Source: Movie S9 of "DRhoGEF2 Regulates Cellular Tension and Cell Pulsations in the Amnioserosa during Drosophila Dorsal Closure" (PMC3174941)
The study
The authors lower or raise the level of DRhoGEF2, an upstream regulator of Rho signalling, in Drosophila embryos and study the amnioserosa, the single layer of polygonal cells covering the dorsal side of the embryo during dorsal closure. They use live imaging, laser ablation and stainings.

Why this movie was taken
It is the overexpression member of a set that also includes wild-type and DRhoGEF2 maternal mutant embryos. Here UAS-DRhoGEF2 is driven in the amnioserosa by c381-GAL4, in a live embryo at an early stage of dorsal closure (stage 13 in the matching figure). Green is DE-cadherin-GFP, marking cell outlines at the junctions; red is Sqh-mCherry, reporting myosin II. Single panel, time-lapse confocal, one frame every 5 s, with a printed clock from 0 to 1180 s. No scale bar is visible in the two frames supplied. Whether each frame is a projection is not stated for this movie.

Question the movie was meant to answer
In cells overexpressing DRhoGEF2, where is myosin II and how does it behave over time, and how, if at all, does this relate to changes in cell area?

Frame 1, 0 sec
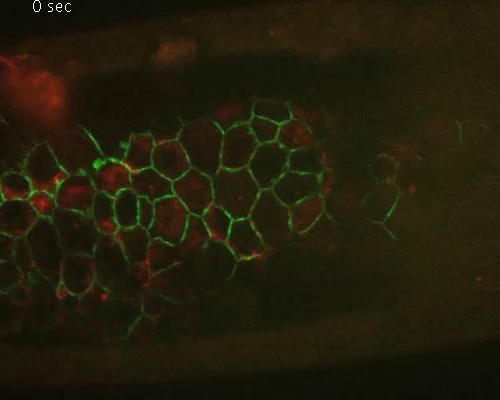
The amnioserosa cells are already under uneven contractile load, with myosin II concentrated across the apices of some cells and sparse in their neighbours. This single epithelial layer covers the dorsal gap and helps close it by shrinking its apical surfaces. In wild-type embryos, actomyosin networks beneath each apex assemble and dissolve over a few minutes, and cell area pulses with them. DRhoGEF2 activates Rho1, which through Rho kinase promotes phosphorylation of the myosin light chain (Sqh) and so contraction. Overexpressing it tests whether excess input makes myosin pulse harder, pulse more often or persist, and whether area follows.

At time zero, Sqh-mCherry spreads as broad medial patches or haze inside many outlines, strongest in a few small cells, while others, including a narrow oval cell, are nearly empty. DE-cadherin still outlines most cells continuously, so adhesion looks largely intact, with a few dense clumps. Several junctions bow into arcs and some cells look rounded, suggesting unequal tension between neighbours. The small, myosin-rich cells are probably contracted, but the dark oval cell shows that small size need not mean high myosin. One frame cannot separate a passing pulse from lasting accumulation. Missing outlines toward the edges probably reflect tissue curving out of focus.

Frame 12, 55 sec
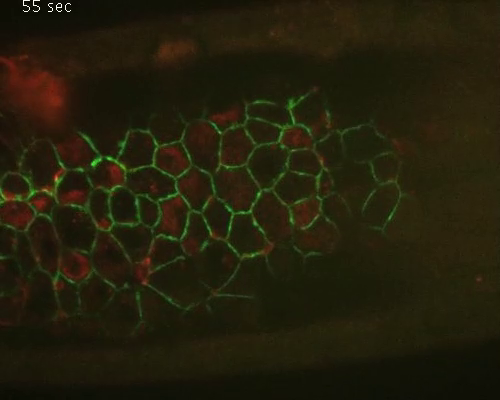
Myosin II is still assembling and dispersing, so excess DRhoGEF2 has not locked every apex into one contractile state. In one cell toward a lateral edge of the sheet, Sqh-mCherry begins as a faint rim just inside the junctions, brightens into a ring by about 30 s, then thickens inward as the ring closes. Its apex loses about a fifth of its area, as expected if a peripheral actomyosin network contracts toward the middle. A nearly empty cell farther along the row also fills with medial myosin by 30 s and shrinks by about a quarter.

The reverse happens in a cell near the dense DE-cadherin clump: its haze clears and its apex enlarges by about a third, probably because it relaxes and its neighbours pull on it. Elsewhere, myosin withdraws to one side of the apex, while several cells stay filled throughout. The narrow oval cell remains nearly myosin-free, so its size is probably set by its neighbours. Outlines newly visible at the periphery probably reflect a focus shift, making area changes there unreliable.

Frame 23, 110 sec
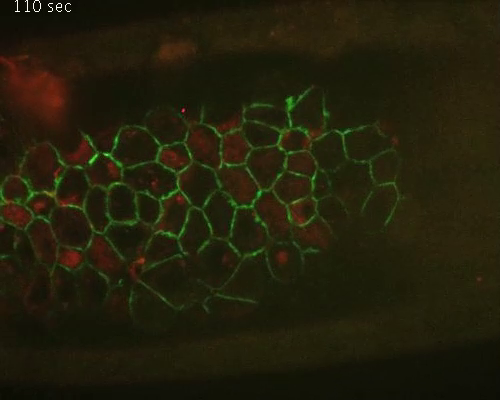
Myosin II is completing contractions in some cells and dispersing in others, so its accumulation under excess DRhoGEF2 is still reversible, at least in part of the tissue. In the cell with the myosin ring, Sqh-mCherry fills the dark center by about 80 s, then condenses into a compact patch as the DE-cadherin outline tightens further. That sequence supports a peripheral network contracting inward. The neighbor beside it also gains medial myosin and appears narrower by 110 s, so contraction here is not a simple alternation between neighbors.

Further along the sheet, one central cell loses its medial haze and its apex seems to widen, while another's broad patch shrinks to a spot against a junction, probably as its network disassembles. The narrow oval cell stays almost empty with little change in size. Some small cells remain myosin-filled throughout, possibly reflecting slower turnover. A central myosin focus appears in a marginal cell, but its outline is coming into focus too, so its assembly is uncertain.

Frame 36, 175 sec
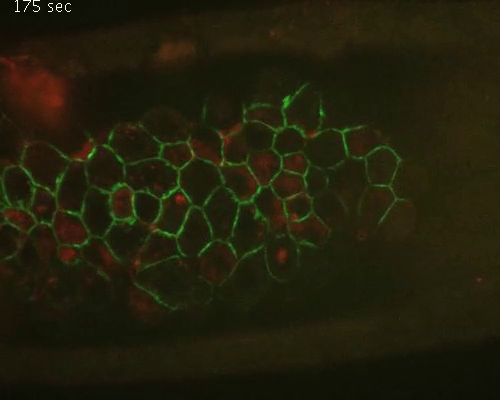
Myosin II has now assembled in the narrow oval cell, so this apex was quiescent rather than permanently unable to contract. Sqh-mCherry appears as a faint haze around 130 s and fills the apex by 165-175 s, while the outline narrows and its DE-cadherin looks thicker, probably because the junctions are being compressed or buckled. The adjoining myosin-poor cell widens, as expected if it is stretched toward the contracting cell. This corrects my earlier suggestion that only neighbors set the oval cell's size.

A larger cell nearby also gains medial myosin and shrinks, while the cell bordering it lengthens. In the other direction, a small rounded cell near the edge of the imaged sheet loses its myosin and its apex enlarges, consistent with network disassembly and relaxation. Area and medial myosin therefore change in opposite directions in these cells. Turnover is uneven, however: one compact cell stays filled, and the marginal cell keeps its central focus for the whole interval.

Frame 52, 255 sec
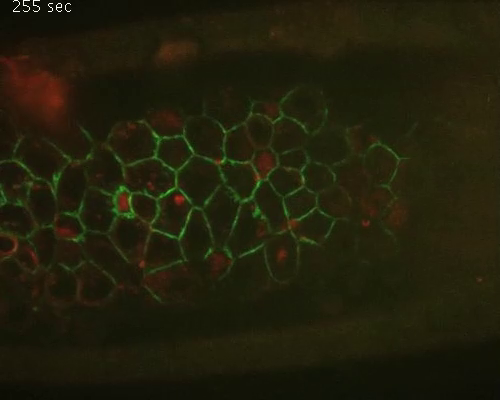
Contraction is now deepening in a few cells while much of the central sheet relaxes. In the oval cell, Sqh-mCherry grows denser as the apex narrows to about a third of its size before the pulse, and its DE-cadherin border thickens and turns ragged, probably because the membrane folds faster than junction material is removed. A larger neighbor further along flattens steadily to a myosin-packed strip. The compact myosin-filled cell beside it clears and doubles in area, so that long-lived accumulation was also reversible.

Several small central cells lose medial myosin and their apices widen, while one between them stays filled and compact and shrinks further. At the edge of the view, another cell gains a peripheral myosin ring, resembling the earlier ring-first contraction, though focus is shifting there.

The spot beside a junction has persisted since about 110 s while its apex widens by about a sixth. That fits a stable remnant left behind as the rest of the apical network disassembled. Myosin's local brightness alone does not predict area; its spread across the apex probably matters.

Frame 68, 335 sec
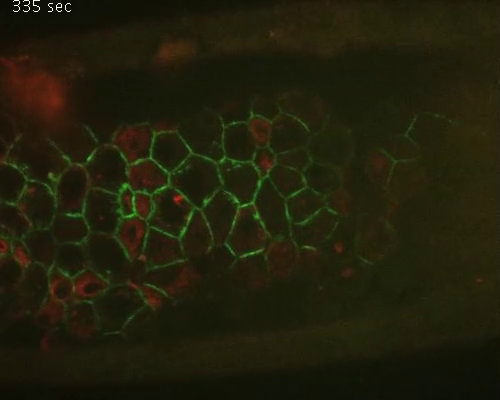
Contraction has recruited a connected group of cells around the oval cell, so neighbors can pulse in overlapping phases as well as stretch one another. The adjoining cell that widened earlier now fills with medial Sqh-mCherry from about 270 s and shrinks by a third, perhaps because stretch triggered its contraction, though its own Rho rhythm could explain this too. The oval cell reaches its smallest size at about 290 s, less than a third of its area before the pulse, just as its myosin begins to fall. It has only started to widen by 335 s, with its DE-cadherin border still ragged. Two cells on its other side gain broader medial haze and also become smaller.

The cell below the pair builds a peripheral myosin ring that thickens inward as its outline tightens, and two cells near the lateral margin do likewise. This strengthens the ring-first pattern, although a domed apex crossing the focal plane could look similar. Meanwhile, the flattened strip-like cell loses its myosin and widens, so even its deep contraction reversed. The junction-side spot persists while its cell widens by nearly a fifth, again separating a local focus from apex-wide contraction.

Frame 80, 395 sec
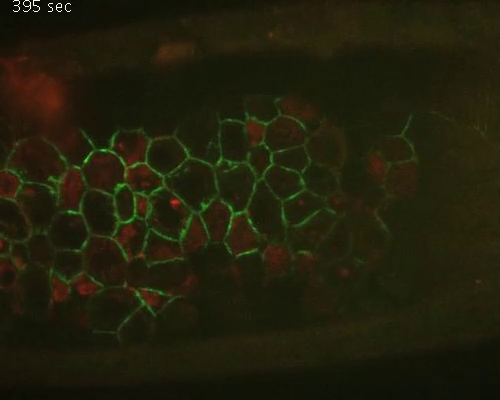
The oval cell is now relaxing, so a deep contraction under excess DRhoGEF2 is reversible. Its remaining Sqh-mCherry clears by about 365-375 s, and the apex widens to about three fifths of its size before the pulse by 395 s, while its DE-cadherin border turns from ragged to smooth. Myosin loss therefore runs ahead of shape recovery, which is still incomplete more than four minutes after filling began. The smoothing supports buckling of a compressed junction rather than lasting damage or loss of adhesion. The partner cell beside it keeps its myosin and narrows further, so the two now are in opposite phases, and its pull may help widen the oval cell.

In the two cells near the lateral margin and the one below the pair, the myosin rings close into filled patches; the marginal apices shrink most clearly. A tall cell farther along the sheet also fills from its rim and narrows, extending the ring-first pattern.

Contraction also restarts in the central sheet: three adjacent cells gain medial myosin and tighten together from about 365 s, while a small compact cell above them clears and widens. The junction-side spot still persists without apex-wide contraction.

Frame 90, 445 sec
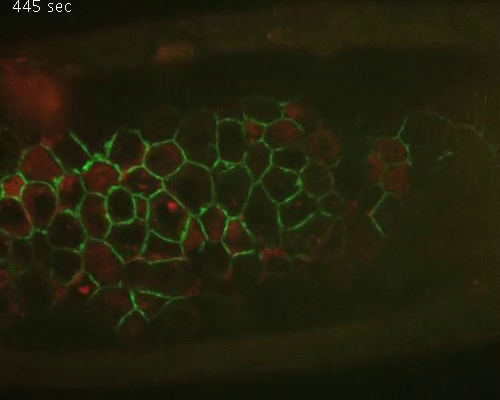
Contraction has passed from the cells around the oval cell to those just beyond them. The oval cell keeps widening, to nearly nine tenths of its earlier size, and stays nearly empty of Sqh-mCherry. The cell below the pair loses its medial myosin between about 405 and 445 s and opens up by nearly a third, so its ring-first contraction also reversed. The partner cell's myosin fades somewhat, but its apex remains narrow, so recovery again lags behind myosin loss.

On the oval cell's other side, the large domed cell gains denser medial myosin and shrinks. Its smooth DE-cadherin arc crumples into a thick, ragged border, a second case that fits junctions buckling as the apex contracts. The previously dark cell between them begins filling from its rim and narrows. Release by one cell may load its neighbors, though independent Rho timing could produce the same order.

In one cell near the lateral margin, myosin condenses into a compact focus as the surrounding signal thins, suggesting late network collapse. The junction-side spot persists in its broad cell.

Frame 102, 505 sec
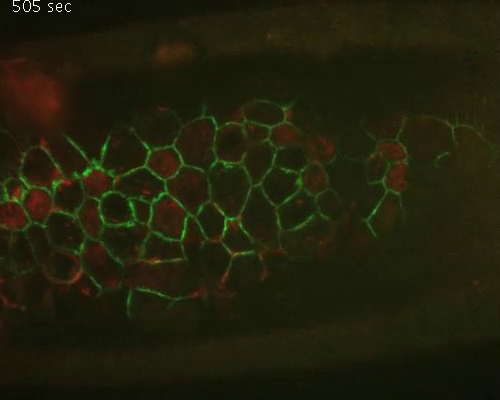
Contraction is passing between neighboring cell groups, and the ring-first sequence recurs where the outlines are clear. In two adjoining cells beyond the DE-cadherin clump, Sqh-mCherry starts as thick peripheral rings around dark centers. The rings close by about 475 s, and the better-resolved apex shrinks to a compact, filled disc by 505 s. Its in-focus outline throughout makes a domed apex crossing the focal plane a less likely explanation for this pair.

The broad cell that held the junction-side spot now contracts across its apex. Haze spreads inward, the focus fades into it, and the outline tightens by almost a fifth. For as long as the myosin was confined to the spot this apex had widened, so distributed myosin again predicts area better than a local focus. A small focus in an adjacent cell persists without such tightening. Two connected cells farther along the sheet also fill and shrink.

The compact trio beside them does the reverse: its medial myosin clears, leaving junctional remnants in one cell, and the middle apex widens slightly. Pull from contracting neighbors may assist this release. The cell under the clump stays filled and small, so persistence still varies between cells.

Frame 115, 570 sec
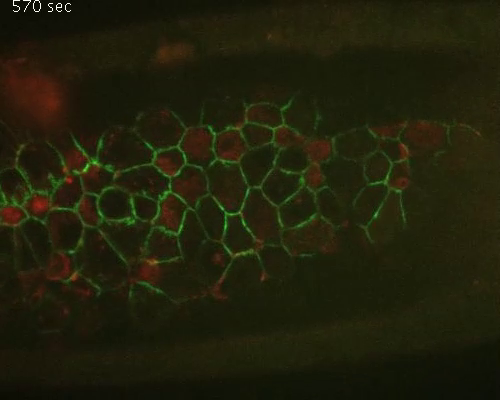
Contraction is condensing in some apices while neighbours take up the slack. In one myosin-filled cell beyond the DE-cadherin clump, Sqh-mCherry gathers from a broad patch into a bright central focus as its apex flattens and shrinks, probably because the medial network collapses inward. A focus formed this way differs from the junction-side spot, which stayed put without apex-wide contraction.

In the central sheet, a dark apex gains myosin around its rim, fills by about 550-560 s and shrinks by about a fifth, alongside a neighbour that contracts more clearly. Because its outline stays in focus, it supports the ring-first sequence. A ring near the lateral margin also closes, but its junctions are too faint to measure area well.

Another filled cell, the one that held the junction-side spot, narrows by about a quarter with its border crumpling, while the oval cell's partner beside it rounds out and widens, consistent with mechanical pulling. A pointed cell further along loses its myosin and widens. The long-filled cell under the clump now fades too, without clear re-expansion, so even its persistent accumulation is dispersing.

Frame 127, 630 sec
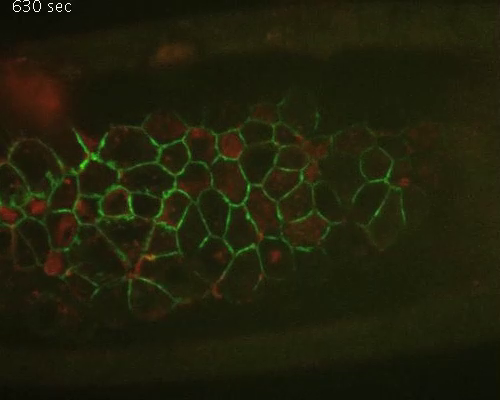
The oval cell is starting a second contraction, so a single apex can pulse, relax fully and pulse again under excess DRhoGEF2. Having regained its full size by about 570 s, it gains Sqh-mCherry along its rim from about 600 s, fills by 630 s and shrinks by about a quarter. The first filling began near 130 s, so the two are about eight minutes apart. Its partner, which contracted just after it the first time, is empty and widens by a quarter, probably because it is being stretched. Elsewhere in the central sheet, a small cell clears its medial patch by 600 s and opens up.

The ring-first sequence recurs in a cell that starts nearly dark: its myosin thickens inward around a dark core as its outline narrows. A ring near the lateral margin closes into a dense disc. Another patch near that margin condenses into a thin strip where junctions now converge, consistent with near-complete apical collapse, although its borders are faint.

Several adjacent central cells refill with diffuse myosin and shrink by about a tenth to a fifth, so their contraction is just beginning. Fading at the far end affects DE-cadherin too and is probably a focus change.

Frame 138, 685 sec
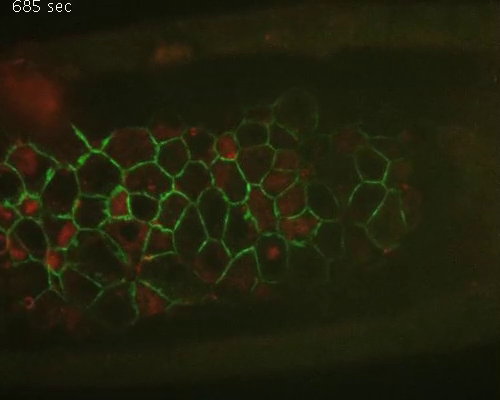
Myosin II is deepening contractions already under way and starting new ones, by more than one route. In the oval cell, Sqh-mCherry densifies and the apex narrows sharply, by about a third, as its DE-cadherin border thickens and crumples for the second time; its partner stays empty. The cell on the oval cell's other side loses remaining myosin and widens. The nearby dark-cored ring closes by about 665 s as its apex narrows. Below the pair, a broad cell builds a new ring around a dark core but has shrunk only slightly, so assembly again seems to precede tightening.

A large domed cell gathers myosin into a central patch from about 660 s, without a clear preceding ring, while its smooth outline pulls in and turns spiky. Ring-first assembly is therefore common but not universal.

The thick X-shaped DE-cadherin junction thins and opens as a bordering cell widens, consistent with unfolding of compressed membrane. One focus near the lateral margin disperses into haze while its neighbour's persists in an apex that stays broad, again separating focal myosin from area loss.

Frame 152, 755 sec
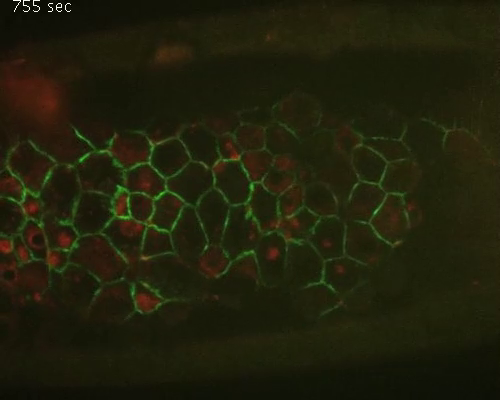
Contraction is now passing from the oval cell to its partner, in the same order as in their first pulses. The oval cell has collapsed to a narrow, myosin-filled strip, about a third of its relaxed area, with a crumpled DE-cadherin border. Sqh-mCherry appears across its stretched, previously empty partner by about 755 s, and that apex has also become smaller. Stretch may have triggered this, but independent Rho timing remains possible.

In the broad cell below them, the dark-cored ring closes into a compact patch as the apex tightens, supporting the suggestion that assembly precedes area loss. A nearly empty cell near the lateral margin builds a ring from about 720 s, which thickens inward as its in-focus outline narrows. A triangular cell farther along the margin also condenses its myosin and shrinks.

Relaxation continues elsewhere: the large domed cell's patch disperses into haze, while two central cells clear and one visibly widens. A bright focus still persists in a broad apex, so local accumulation alone does not produce sustained area loss.

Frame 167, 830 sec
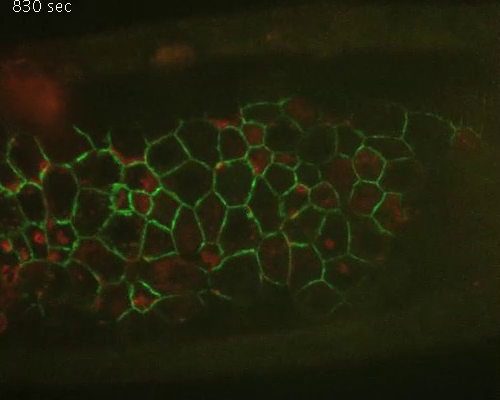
Contraction is handing over from the oval cell to its partner. Sqh-mCherry densifies in the partner and its apex shrinks by a third, while the oval cell's myosin declines from about 765 s. The oval cell is near its smallest at that time and is still narrow with a ragged DE-cadherin border at 830 s, so shape recovery again lags myosin loss. The cell below them clears by about 805 s and its apex spreads, completing its ring-first pulse. Release there may ease contraction of the partner, but independent Rho timing could give the same order.

Near the lateral margin, a myosin ring closes into a compact focus by about 820 s, and a small cell nearby clears and enlarges. In the central sheet, a bright-spotted cell empties and rounds out, widening by about two thirds, while two cells beside it fill further and each lose about a third of their area. This is a clear exchange between neighbours rather than shared relaxation. A dark apex farther along also fills and shrinks.

The bright focus in the broad apex finally disperses into haze with little area change, so even long-lived foci turn over; a similar one beside it persists.

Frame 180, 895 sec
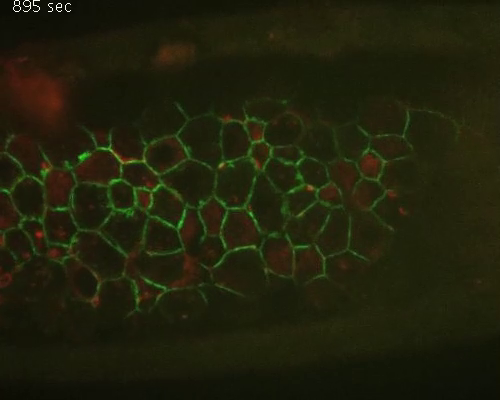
The oval cell is recovering its shape again, about two minutes after its myosin II began to fall. Its apex rounds out from about 840 s and most of its ragged DE-cadherin border smooths, again consistent with unfolding of compressed junctions, but by 895 s it has regained only about two thirds of its relaxed area. The partner stays filled with Sqh-mCherry and narrows, so its pull may assist this recovery.

A new contraction starts beyond them: a tall, nearly empty cell gains haze across its whole apex from about 850 s and shrinks by about a third, while the cell below loses medial myosin and expands. A neighbour fills similarly by about 885 s. Neither shows a clear ring first, so rim assembly is not obligatory. A cell near the lateral margin does develop a faint rim around a dark core as its outline narrows.

In the central sheet, several apices refill and tighten, the two compact cells that filled earlier contract further, and a small cell at the base of a filling one clears and widens. Two foci in broad cells further along fade with little area change, reinforcing that local myosin alone is a poor predictor of contraction.

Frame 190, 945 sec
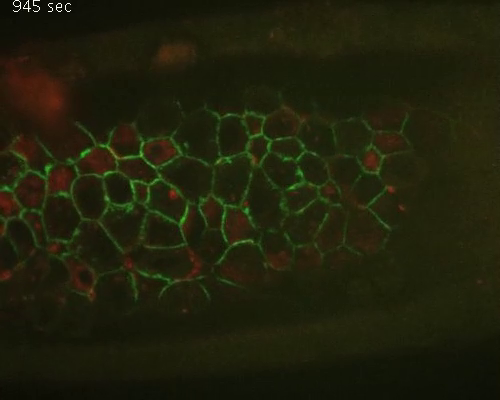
Contraction is starting again in several apices while others keep expanding, and two ring-first pulses are now well resolved. In a central cell with sharp junctions, Sqh-mCherry thickens inward from the rim and its dark core shrinks as the DE-cadherin outline tightens, losing over a quarter of its area. A dark-cored cell near the lateral margin does the same, though its borders are fainter. The domed cell further along also gains myosin and becomes smaller.

The oval cell, now myosin-empty, widens steadily to over four fifths of its largest size, while its narrow partner loses some myosin without reopening, as if shape again lags. In another neighbouring pair, a myosin-filled cell compacts while the emptier cell below lengthens, consistent with pulling across their shared junction. Beside them, a dark apex fills from about 930 s but shrinks only modestly so far, fitting assembly before force.

The cell that held the first junction-side spot grows a new focus near a junction from about 910 s, and again its apex widens rather than shrinks. Toward the far end, two cells lose medial haze, and one clearly widens.

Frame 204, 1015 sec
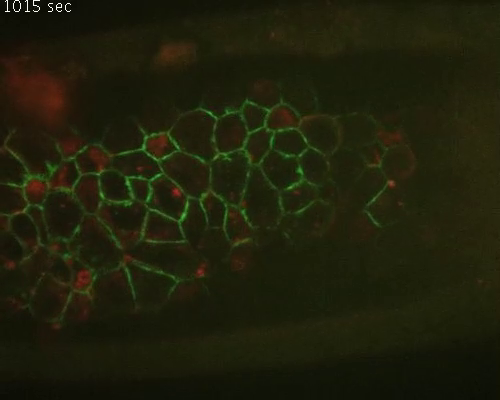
Both ring-first pulses have now closed and condensed as their neighbours released. In the sharply outlined central cell, Sqh-mCherry fills the dark core by about 970-980 s and the apex keeps shrinking. Two cells bordering it lose their medial haze and widen, consistent with relaxing networks being stretched by the contracting cell. The ring near the lateral margin closes more slowly, into a dense patch by about 1005 s.

Near the DE-cadherin clump, another cell concentrates its broad myosin into a compact disc as its border tightens and turns ragged, probably through medial network collapse and junction buckling. The oval cell stays open and empty, and its partner now clears and widens by about half, ending its own second pulse. The large smooth-outlined cell on the oval cell's other side gains diffuse haze without a clear ring and shrinks by about a third.

In the central sheet, the domed cell fills and contracts as two small cells beside it expand. The focus in the broad apex still persists while that apex widens. Outlines lost along one lateral margin and at the far end probably reflect focus drift, so area there is unreliable.

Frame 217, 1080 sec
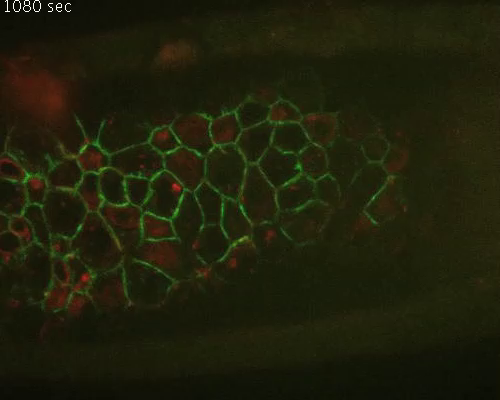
Contraction has moved from the sharply outlined central cell to the broad cells on one side of it. That cell's Sqh-mCherry thins while its apex stays small, so shape again lags myosin loss. Two neighbours that had been wide and nearly empty now fill with diffuse medial myosin and shrink by about a fifth to a quarter, and the next cell in the row fills and narrows. The neighbours that released earlier, on the other side, stay open and largely empty. Being stretched could have triggered the broad cells, but intrinsic Rho timing could also explain them.

In the central sheet, a four-sided cell fills from about 1050 s and shrinks, along with less well-bounded neighbours that fill later. Near the DE-cadherin clump, the compact disc tightens further, while the cell beside it clears and widens. Near the lateral margin, the closed ring condenses to a focus, and a nearly empty cell forms a new ring as its outline shrinks. The oval cell stays open while its partner keeps widening.

Further along, an empty cell rounds out as its ragged DE-cadherin border smooths, again fitting junction unfolding. The focus in the broad apex persists with little area change.

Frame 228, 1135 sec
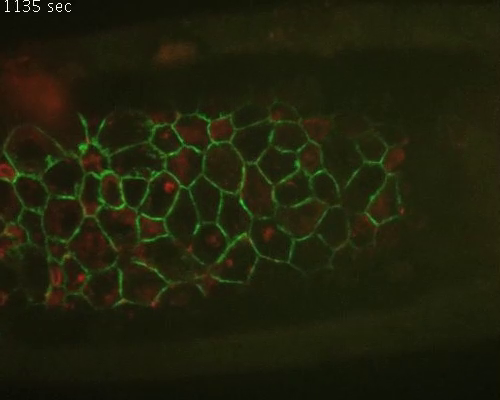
Myosin II is starting a third pulse in the oval cell, while earlier pulses close or release around it. Sqh-mCherry appears just inside the junctions by about 1110 s and thickens inward by 1135 s as the apex loses about a fifth of its area. Fillings of this apex that began near 130, 600 and now 1100 s suggest a rhythm of about eight minutes. Its outline stays sharp, so a focus change is an unlikely cause, and its partner remains empty and wide, as at the start of the earlier pulses. The four-sided cell nearby keeps its myosin and shrinks further, while the haze in the cell below it thins.

Near the lateral margin, a myosin ring closes from an open core to a narrow slit as its apex flattens. Toward the DE-cadherin clump, a small compact cell loses its patch and widens. Two broad cells gain medial haze, one shrinking modestly.

The long-lived focus moves away from its junction and spreads slightly, with little area change, probably because its medial network is rearranging. Outlines emerging at the margins probably reflect focus drift.

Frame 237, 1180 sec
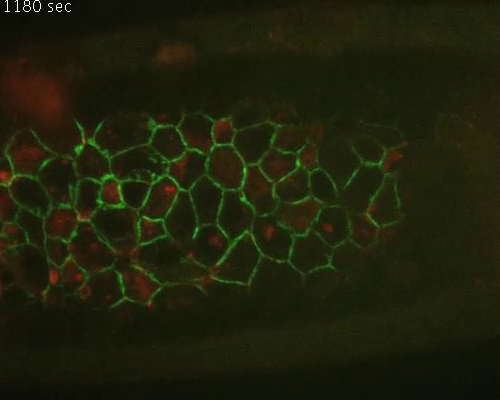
Myosin II is still cycling at the end of the movie, so excess DRhoGEF2 has not frozen the tissue in contraction. In the oval cell, the Sqh-mCherry ring closes by about 1160 s and the apex shrinks further, with its DE-cadherin border thickening. Its myosin is still rising and its apex is still larger than at the low points of its first two pulses, so this third contraction is unfinished when recording stops; its partner stays empty. The cell below loses its medial haze and widens, as does the compact cell under the DE-cadherin clump.

Another dark-cored cell nearby fills and tightens, and the slit near the lateral margin closes into a dense patch. The cell with the long-lived focus near its junction gains haze across its apex and shrinks by about an eighth, whereas a new focus elsewhere appears by about 1170 s without clear area loss.

Across the movie, apical myosin and area moved in opposite directions in all 38 cells that could be followed for long periods, and area trailed myosin by about 45 s. Isolated foci predict area poorly.

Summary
The amnioserosa contracts through reversible assembly of actomyosin beneath each apex. With DRhoGEF2 overexpressed, myosin II (Sqh-mCherry) was dense in some apices and nearly absent in others at 0 s, and it kept cycling until 1180 s. One oval cell shows the cycle best. It filled from about 130 s, shrank to under a third of its area by about 290 s with its DE-cadherin border turning ragged, lost its myosin by about 370 s, and regained full size by 540-570 s. It filled again from about 600 s, was smallest near 765 s and had largely reopened by about 960 s; a third filling began near 1100 s and was unfinished at the end. Its partner contracted two to three minutes after it in both complete cycles.

Assembly often began as a rim and thickened inward, but some apices filled diffusely or from the center. Area recovery usually trailed myosin loss. Adhesion held: DE-cadherin outlines stayed largely continuous where in focus. Excess Rho activation therefore did not lock the sheet in contraction.

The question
Myosin II lies mainly across the apex inside the junctions, as haze, rings, filled patches or foci, and a typical pulse lasts two to three minutes at half height. In all 38 cells followed for long periods, area fell as apical myosin rose, with area trailing by about 45 s. Because myosin leads, concentration by shrinkage alone cannot explain the link. Isolated foci predict area poorly: one apex widened by nearly half between 175 and 395 s while its junction-side spot persisted, then contracted once haze spread across it.

The wild-type companion movies differ. Measured the same way, wild-type apices contract about every 300-310 s and lose 21-24% of their area; with DRhoGEF2 overexpressed, the interval is 390-450 s and the loss 40-44%. Wild-type myosin gathers in small local patches in larger, more elongated cells; here it fills whole apices of rounder cells. This fits stronger, slower and more extensive contraction, but it rests on two movies per genotype. Focus drift makes area at the margins unreliable.

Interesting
1. Excess Rho input may lengthen the cycle. The oval cell pulsed about every eight minutes, beyond the 1.5-6 min reported for amnioserosa myosin pulses (PMC4656187). I am confident of this cell's timing, moderately so of the slowing, because the movie is short relative to the period. Record for an hour and compare periods across several embryos and graded DRhoGEF2 levels.

2. Myosin reaches the rim before the center in over half of pulses: at least 10 s earlier in 32 of 55, and later in 15. Rho activation may start near junctions, but a domed apex crossing the focal plane could mimic it. I am fairly sure of the tendency, less of the cause. Image z-stacks with a Rho activity sensor every few seconds in both genotypes.

3. DE-cadherin borders turn ragged during contraction and smooth again within a few minutes of relaxation, suggesting that junctions buckle when shrinkage outpaces membrane removal. Over the whole of closure, endocytosis removes excess junction, and blocking Rab5 leaves junctions ruffled (PMC6291457); whether it matters within one pulse is open. I am confident of the shape change and moderately confident of buckling. Image a membrane marker alongside DE-cadherin, and test whether Rab5 block slows smoothing after each pulse.

